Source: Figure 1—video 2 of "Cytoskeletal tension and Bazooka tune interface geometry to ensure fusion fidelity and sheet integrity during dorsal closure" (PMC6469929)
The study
The authors film living Drosophila embryos during dorsal closure, when the right and left flanks of the segmented epidermis meet over the amnioserosa and fuse at the dorsal midline. They ask how the two flanks come to match, counting leading-edge cells and measuring the width of each segment compartment.

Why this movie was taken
It follows cells at the leading edge of posterior compartments ("stripes") in otherwise unperturbed embryos. Engrailed-Gal4 drives Actin-GFP in the stripes; ubiquitous E-cadherin-GFP outlines all cells. Both are GFP, shown in one greyscale channel. Dorsal view, anterior left; upper and lower flanks are right and left, with the amnioserosa between. Four panels show separate examples, which the authors sorted into three types; each has its own clock in minutes and a panel goes black once its clip ends. The last clock reads 35.0 min. Yellow arrowheads mark cells the authors followed. Frames are confocal projections, generally one to four per minute. Scale bars 10 µm.

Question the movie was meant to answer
Do the cells at the leading edge of each stripe change in number or arrangement as the flanks approach, and do opposite stripes behave alike?

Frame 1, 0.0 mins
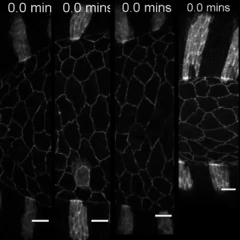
During dorsal closure, the two epidermal flanks are drawn over the amnioserosa and must meet segment to segment. In other studies, amnioserosa contraction, tension in a leading-edge actomyosin cable and, late on, zippering by protrusions drive this movement, and filopodia help opposing cells match [PMC5339884]. Here Engrailed-Gal4 marks the posterior compartments with Actin-GFP, while E-cadherin-GFP outlines the large amnioserosa cells. Anterior compartments lack the actin reporter, so their darkness does not mean they lack actin. The experiment asks whether a stripe's leading-edge cells change number or arrangement, and whether its partner opposite does the same.

All four examples are still open, with no contact between flanks. The fourth is furthest along: its gap is roughly 55–60 µm, against about 80–100 µm in the others, and its amnioserosa cells near the lower flank are flattened along the margin. Actin is concentrated where many stripes meet the amnioserosa, consistent with the cable. Most fronts are continuous, but one upper stripe in the fourth is forked: a dark wedge separates a broad actin-rich end from a posterior cell tapering to a point about 2 µm short of the margin. The second example's lower stripe also steps back at its posterior edge. In other embryos an anterior "mixer" cell shifts across this boundary and further cells, one of them from the posterior compartment, intercalate behind it [PMC2882433], so the wedge may be a mixer cell and the tapered cell an intercalating one; a weakly expressing stripe cell is the alternative.

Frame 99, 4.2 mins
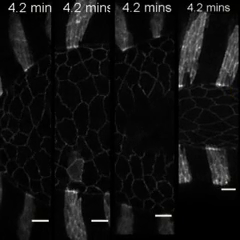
The flanks are converging in all four examples, but none has touched yet. Measured against the scale bars, the gap falls fastest in the fourth (about 58 to 42 µm), followed by the second (about 94 to 84 µm), with smaller losses in the other two. The fourth's clock rate is about five times that in the authors' full-length movie of the same genotype (about 0.8 µm per minute), so these clocks compare examples better than they give absolute speeds. In the fourth example the amnioserosa cells flatten further along the margin, as expected if the sheet contracts mainly between the flanks. The blank amnioserosa centre in the third is probably tissue leaving the focal volume, not lost cells.

The leading edge changes less. The first example's upper front tilts and shortens slightly, from about 8 to 7 µm, perhaps because the cable contracts. The second's lower stripe has a clear posterior notch: a narrow labelled cell ends about 2–3 µm behind the margin beside its actin-rich front. In the fourth, the fork persists, and at the posterior corner of the neighbouring stripe, where the authors place an arrowhead, a labelled strand has come from roughly 3 to under 2 µm of the margin. It may be advancing into the front, but no cell has clearly joined yet.

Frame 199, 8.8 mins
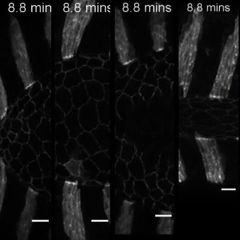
The flanks keep converging without touching, and the amnioserosa is shrinking fastest where they are already close. In the first example, the gap falls from about 73 to 60 µm at the central stripe pair, but from roughly 47 to 23 µm at the more anterior pair, where amnioserosa cells are small. That fits closure advancing from an anterior canthus, probably by apical constriction. In the fourth the gap drops from about 42 to 28 µm, while the other two lose about 10 µm.

The fourth example now shows a labelled cell reaching the leading edge. The strand at its upper stripe's posterior corner, where the authors had placed their arrowhead, meets the margin, set apart from the actin-rich front by a thin dark line; the stripe opposite shows no separate cell of this kind. The fork's tapered cell also reaches the margin, although its broad arm has drifted out of view. Both movements fit posterior cells intercalating into the edge. The fourth's lower stripe also puts out a small actin-rich point at its anterior corner, probably a brief leading-edge protrusion. In the second, the lower posterior cell stays about 2–3 µm behind the margin and a small notch opens on the upper stripe. The first's upper front recovers its 8 µm length.

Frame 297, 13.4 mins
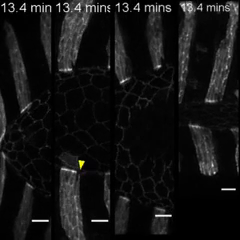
All four examples keep closing without clear stripe contact, now at similar rates: each central gap loses roughly 12–15 µm. In the fourth, the flattened amnioserosa is only about 16 µm wide; in the first, the anterior pair has closed to about 10 µm, supporting advance from that canthus.

The second example's lower front is being rearranged. Its narrow posterior labelled cell, separated from the actin-rich front by a thin dark line, has advanced from about 2.5 to 1.5 µm behind the margin, and the authors now place an arrowhead there. That direction fits a stripe cell entering the edge. In other studies, "mixer" cells shift from the adjoining anterior compartment and turn on Engrailed while other cells intercalate behind them [PMC2882433]; the dark interval could be such a cell, but its origin is not visible. The upper front has a matching notch, with its posterior cell still about 2–3 µm back.

In the third example, one upper stripe carries a similar posterior spike, about 5 µm behind the front's edge and not yet moving toward it. The fourth's lower projection has merged into an oblique front offset about 10 µm from the nearest opposite stripe, so alignment remains unfinished.

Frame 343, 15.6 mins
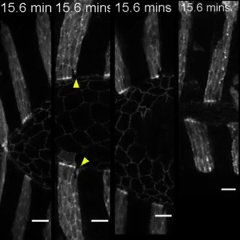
In the second example, a labelled cell now reaches the leading edge at the posterior corner of the lower stripe: its tip, brighter than before, has closed the last 1–2 µm to the margin beside a dark wedge. The matching cell on the upper stripe tapers to a point and has advanced to just under 2 µm from the margin. Both are approaching the edge, which favours entry over being squeezed off, and the authors mark both. Each wedge could be an unlabelled neighbour, such as an incoming mixer cell, or a stripe cell expressing little Gal4. The third example's upper posterior spike also persists and may be starting to advance.

In the first example, the anterior stripe pair now appears to touch, with GFP concentrated at the meeting point, while its central gap falls from about 47 to 35 µm, as expected if the canthus advances backward. The fourth's gap narrows only from about 16 to 13 µm, and its stripes remain offset.

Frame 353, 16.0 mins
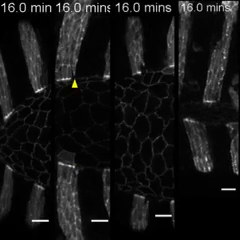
The flanks hardly advance in the two examples filmed continuously. The fourth's stripes still face an open gap of about 13 µm. In the second, the lower posterior cell holds its bright tip at the margin, while the upper tapered cell stays just under 2 µm short of it.

The first and third examples return after the same blank, both refilmed about 10 µm further posterior. They are neighbouring stretches of one embryo: the pair that now enters the first view, about 58 µm apart, is the anterior pair that has just left the third, recognisable by a faint strip beside its upper stripe. Gaps fell from about 35 to 31 µm and 78 to 75 µm, but the true pause is uncertain, so these are not rates. The first view's touching pair has gone out of frame, and gaps widen pair by pair toward the posterior, consistent with closure advancing backward.

The third view's amnioserosa centre is now continuous, supporting focal loss over missing cells. Both its opposing stripes carry a narrow posterior spike beside a dark wedge, the upper about 3–4 µm and the lower about 2–3 µm behind the margin, so similar rearrangements may be under way on both flanks.

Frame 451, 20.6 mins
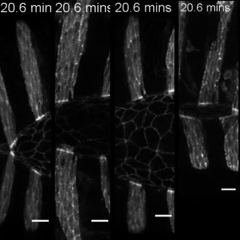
Zippering has reached the next stripe pair in the first view: their actin-rich fronts now meet, or nearly so, at the canthus after a 30 µm gap, while the pair behind falls from about 57 to 33 µm. The second and third views' gaps drop from about 50 to 29 and 75 to 52 µm. The fourth's central gap shrinks only from 13 to about 9–10 µm with its stripes still offset, but its next posterior pair is almost meeting, so it is probably closing from its posterior end.

Meanwhile labelled cells move up to the leading edge. The second example's upper posterior cell reaches the margin, joining its lower counterpart, and the third's upper cell advances from 3–4 to within about 1 µm, its tip brightening. The third's lower cell stays about 2 µm back, so partners need not enter together. This direction fits posterior cells intercalating behind an unlabelled cell [PMC2882433].

The amnioserosa is shrinking and probably losing cells. In the third view, a small cell constricts into a point where neighbours' borders radiate, suggesting extrusion. In the second, the dimly labelled cell ahead of the lower front flattens from about 6 to 2–3 µm, by contracting or slipping beneath the epidermis.

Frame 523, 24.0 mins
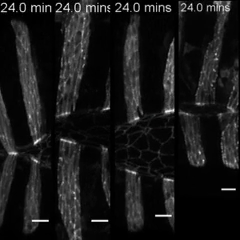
Zippering now completes the first pair seen to match in the first view. Two oblique actin-rich fronts that met at the canthus swing into one transverse seam spanning both stripes at the same width, as expected when facing edges adhere progressively, probably through filopodia and then new E-cadherin junctions. The pair behind follows, its gap falling from about 32 to 11 µm as the intervening amnioserosa collapses into narrow, crowded cells.

The second and third views close from about 28 to 15 and 51 to 31 µm. In the fourth, the central gap narrows only from 9 to 7–8 µm, while its posterior pair now appears to touch, supporting closure from that end.

The third view's upper posterior cell now meets the margin, where the authors place their arrowhead, so this front has gained a labelled member. Its dark wedge is clearer. The lower stripe's cell remains about 2 µm behind, with its notch, so the two flanks rearrange at different times. The second example's upper cell stays at the margin, and the labelled amnioserosa cell ahead of its lower front is no longer visible. An unlabelled cell probably enters beside each labelled one, but none has visibly switched on Engrailed-driven Actin-GFP.

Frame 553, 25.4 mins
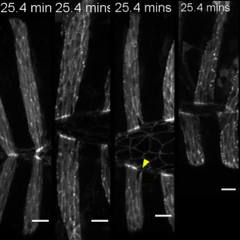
The first view's second stripe pair now zips together: its anterior corners meet at the canthus while the posterior corners stay about 6 µm apart, so the two actin-rich fronts form a V opening backward. The average gap was about 11 µm, and the pair ahead keeps its transverse seam. Contact starting at the anterior corners fits adhesion spreading backward along facing edges, probably as filopodia pull them together.

The third view's gap falls from about 32 to 23 µm and the second's from about 15 to 12 µm. The fourth's central gap barely changes at 7–8 µm, its stripes still offset.

In the third view, the lower stripe's posterior cell catches up. It advances from about 2 µm to within about 1 µm of the margin, as a sliver beside a dark wedge, and the authors place an arrowhead there. The upper stripe already holds its counterpart, so both flanks now carry the same arrangement, the lower one later. An unlabelled cell, perhaps a mixer cell, could occupy each wedge, but neither wedge has gained Engrailed-driven Actin-GFP, so its identity stays open.

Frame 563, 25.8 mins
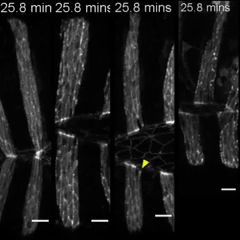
The first view's second stripe pair has nearly finished zippering. Its two fronts, which formed a V opening backward by about 6 µm, now collapse into a compact actin-rich contact with only a small posterior notch. Both stripe ends stay opposite each other, so adhesion is probably spreading along already matched cells; new E-cadherin junctions cannot be separated from actin, since both carry GFP.

The third view's gap falls from about 23 to 20 µm. Its upper stripe keeps the dark wedge with the narrow labelled cell at the margin, and its lower labelled cell also stays within about 1 µm of the margin, so neither cell has been expelled as the gap closes. The lower wedge is less distinct, which could mean narrowing or a shift in focus.

The second example returns after a blank, its gap about 12 µm before and 9 µm now, too uncertain for a rate. Its upper and lower posterior cells both persist at or near the margin, each still separated from the main front by a thin dark interval. The fourth barely changes, and no wedge has visibly gained Engrailed-driven Actin-GFP.

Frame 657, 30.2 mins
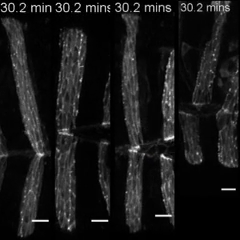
Zippering now brings the facing stripes of the second and third views almost into contact. Their fronts close from about 9 and 20 µm to roughly 2 µm, staying aligned as each V opening backward collapses. In the third, the next posterior pair falls from about 30 to 11 µm while the amnioserosa between is squeezed into a narrow wedge, as expected of an advancing canthus. Since the first and third views belong to one embryo, the same zipper has passed from the first view's pairs to the third's.

Both flanks of the third view keep the same arrangement: an actin-rich front with a narrow labelled cell beside it. The lower cell now reaches the margin with a small actin spot, roughly opposite its upper counterpart, so both edges have gained similar members before meeting. The wedges still lack clear Engrailed-driven Actin-GFP, so mixer identity remains unproven.

In the first view, the posterior notch has closed and the contact has become a smaller, flatter, still actin-rich seam, as expected once both fronts are joined along their width. The fourth's central gap stays at 7–8 µm, its stripes still offset.

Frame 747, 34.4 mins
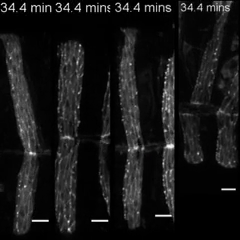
Zippering has carried the second and third views past contact into fusion. In the second, the two actin-rich fronts merge into one straight seam, and the pair behind falls from about 11 to 3 µm. In the third, that next pair closes fully from about 10 µm: the anterior corners meet first, the V then collapses backward, and one transverse seam remains, consistent with adhesion spreading along matched edges.

In the third view, the narrow posterior cells of both flanks now meet across the midline at their own actin spot, separated from the main seam by a dark gap. Similar arrangements on each side therefore appear to fuse in register. The dark gap could hold facing mixer cells, but it still gains no clear Engrailed-driven Actin-GFP. In the second, the upper and lower posterior cells also face each other beside the seam, but about 2 µm of dark tissue still separates their tips, so their fusion lags behind that of the main front.

The first view's seam stays actin-rich while the stripe around it widens slightly, so actin is not cleared at once after contact. The fourth's central gap holds at 7–8 µm, its stripes still offset.

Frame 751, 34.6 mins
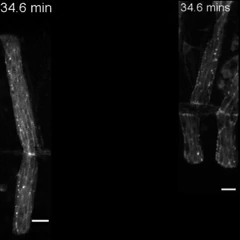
The system barely changes over this fifth of a clock minute. In the first view, the zippered stripes hold their compact, actin-rich seam at the midline, so the contact outlasts fusion by several clock minutes. Actin may still be bracing new junctions there, or the old cable may not yet have disassembled. The faint strip beside the upper stripe's posterior edge is still present, as it has been since before this pair zipped. It could be a neighbour outlined by E-cadherin-GFP or a weakly expressing stripe cell, so I would not call it a new member.

The fourth example's central gap stays at about 7–8 µm with its stripes still offset, while the posterior contact holds.

The second and third clips have ended, so their last views stand: the third's narrow posterior cells had met across the midline, but the second's next pair was never seen to close. The identity of the cells in the dark wedges remains unresolved.

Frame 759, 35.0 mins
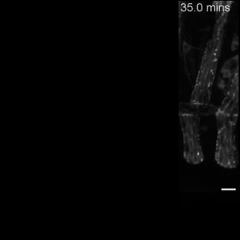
The fourth example, the only one still running, does not visibly change in these last 0.4 clock minutes. A flattened lens of amnioserosa about 8 µm wide still separates its central stripes, whose centres are offset by roughly 7 µm along the margin, and tapers toward the posterior pair, where contact holds. Matching there therefore remains unfinished: in other studies filopodia make the first contacts and help opposing cells match [PMC5339884], but this clip ends before showing whether they correct this offset. In the posterior pair, the actin-rich contact is interrupted by a short dark interval before a separate labelled end, which could be an unlabelled cell at the edge flanked by an intercalated posterior cell.

The first view's seam stayed compact and actin-rich until its clip ended. Overall, leading-edge arrangement differs among stripes: the first view's fuse as plain fronts, while several fronts in the other views gained a narrow posterior labelled cell, and in the third the two partners' cells met in register. No cell was clearly seen switching on Engrailed-driven Actin-GFP, so mixer entry stays an inference.

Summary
Amnioserosa shrinkage and zippering brought the flanks together, probably assisted by leading-edge cable tension. All four examples were open at 0.0 min. The first and third are neighbouring stretches of one embryo, where closure swept backward from an anterior canthus: facing stripes in the first view met by about 20.6 min and formed a transverse seam by 24.0 min, its next pair joined by 25.8–30.2 min, and the third view's pairs nearly met at 30.2 min and fused by 34.4 min. Contact began at anterior corners, and each V then collapsed backward, as expected if filopodia and new junctions match facing cells progressively. The second example fused over the same period. During this approach, narrow labelled cells moved up to the margin at posterior corners of several fronts, beside dark wedges. The fourth example's central stripes remained offset across 7–8 µm from 24.0 to 35.0 min, while its posterior pair stayed in contact. The clock runs perhaps five or six times faster than in the authors' full-length movie of this genotype, and blanks separate segments, so order is safer than rates.

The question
The movie answers largely. Some fronts gain a labelled posterior cell as the flanks approach, and the measured direction is toward the edge: the fourth's upper stripe by 8.8 min, the second's lower (about 2.5 µm behind until 8.8 min, at the margin by 15.6 min) and upper (by 20.6 min), and the third's upper (3–4 µm behind at 16.0 min, at the margin by 24.0 min) and lower (25.4–30.2 min). This fits posterior cells intercalating behind a mixer cell [PMC2882433]; the authors' full-length movie marks similar cells as posterior intercalating cells. Not every stripe changes: the first view's fuse as plain fronts (24.0, 30.2 min). Opposite stripes often make the same change, but at different times, and the fourth's central lower stripe shows no separate cell like its partner's. The third view's entrants meet across the midline at 34.4 min. No wedge cell visibly gains Engrailed-driven Actin-GFP, so mixer entry is an inference. The fourth's fork was present at the start.

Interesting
1. The fourth example's central gap stalls at 7–8 µm while its stripes stay offset (24.0–35.0 min). Misalignment may delay adhesion, or the remaining amnioserosa may resist. The stall is clear; its cause is not. Longer filming, laser ablation of the lens and blocking filopodia would separate these.

2. Bright GFP puncta become prominent within stripe cells and along their borders, especially at 24.0–35.0 min. They could be actin foci preceding hairs or denticles, or junctional accumulations. Confidence is low, since focus changes too. Separate colours for actin and E-cadherin, followed to cuticle stages, would test this.

3. One cell in the second example's amnioserosa carries diffuse label ahead of the lower stripe (0.0 min), lies against its front at 13.4 min, then flattens and is gone from view by 24.0 min. It may be an amnioserosa cell expressing Engrailed-Gal4, or a displaced epidermal cell. The label is clear; its identity is unknown. An amnioserosa marker, Engrailed staining and lineage tracing would decide.

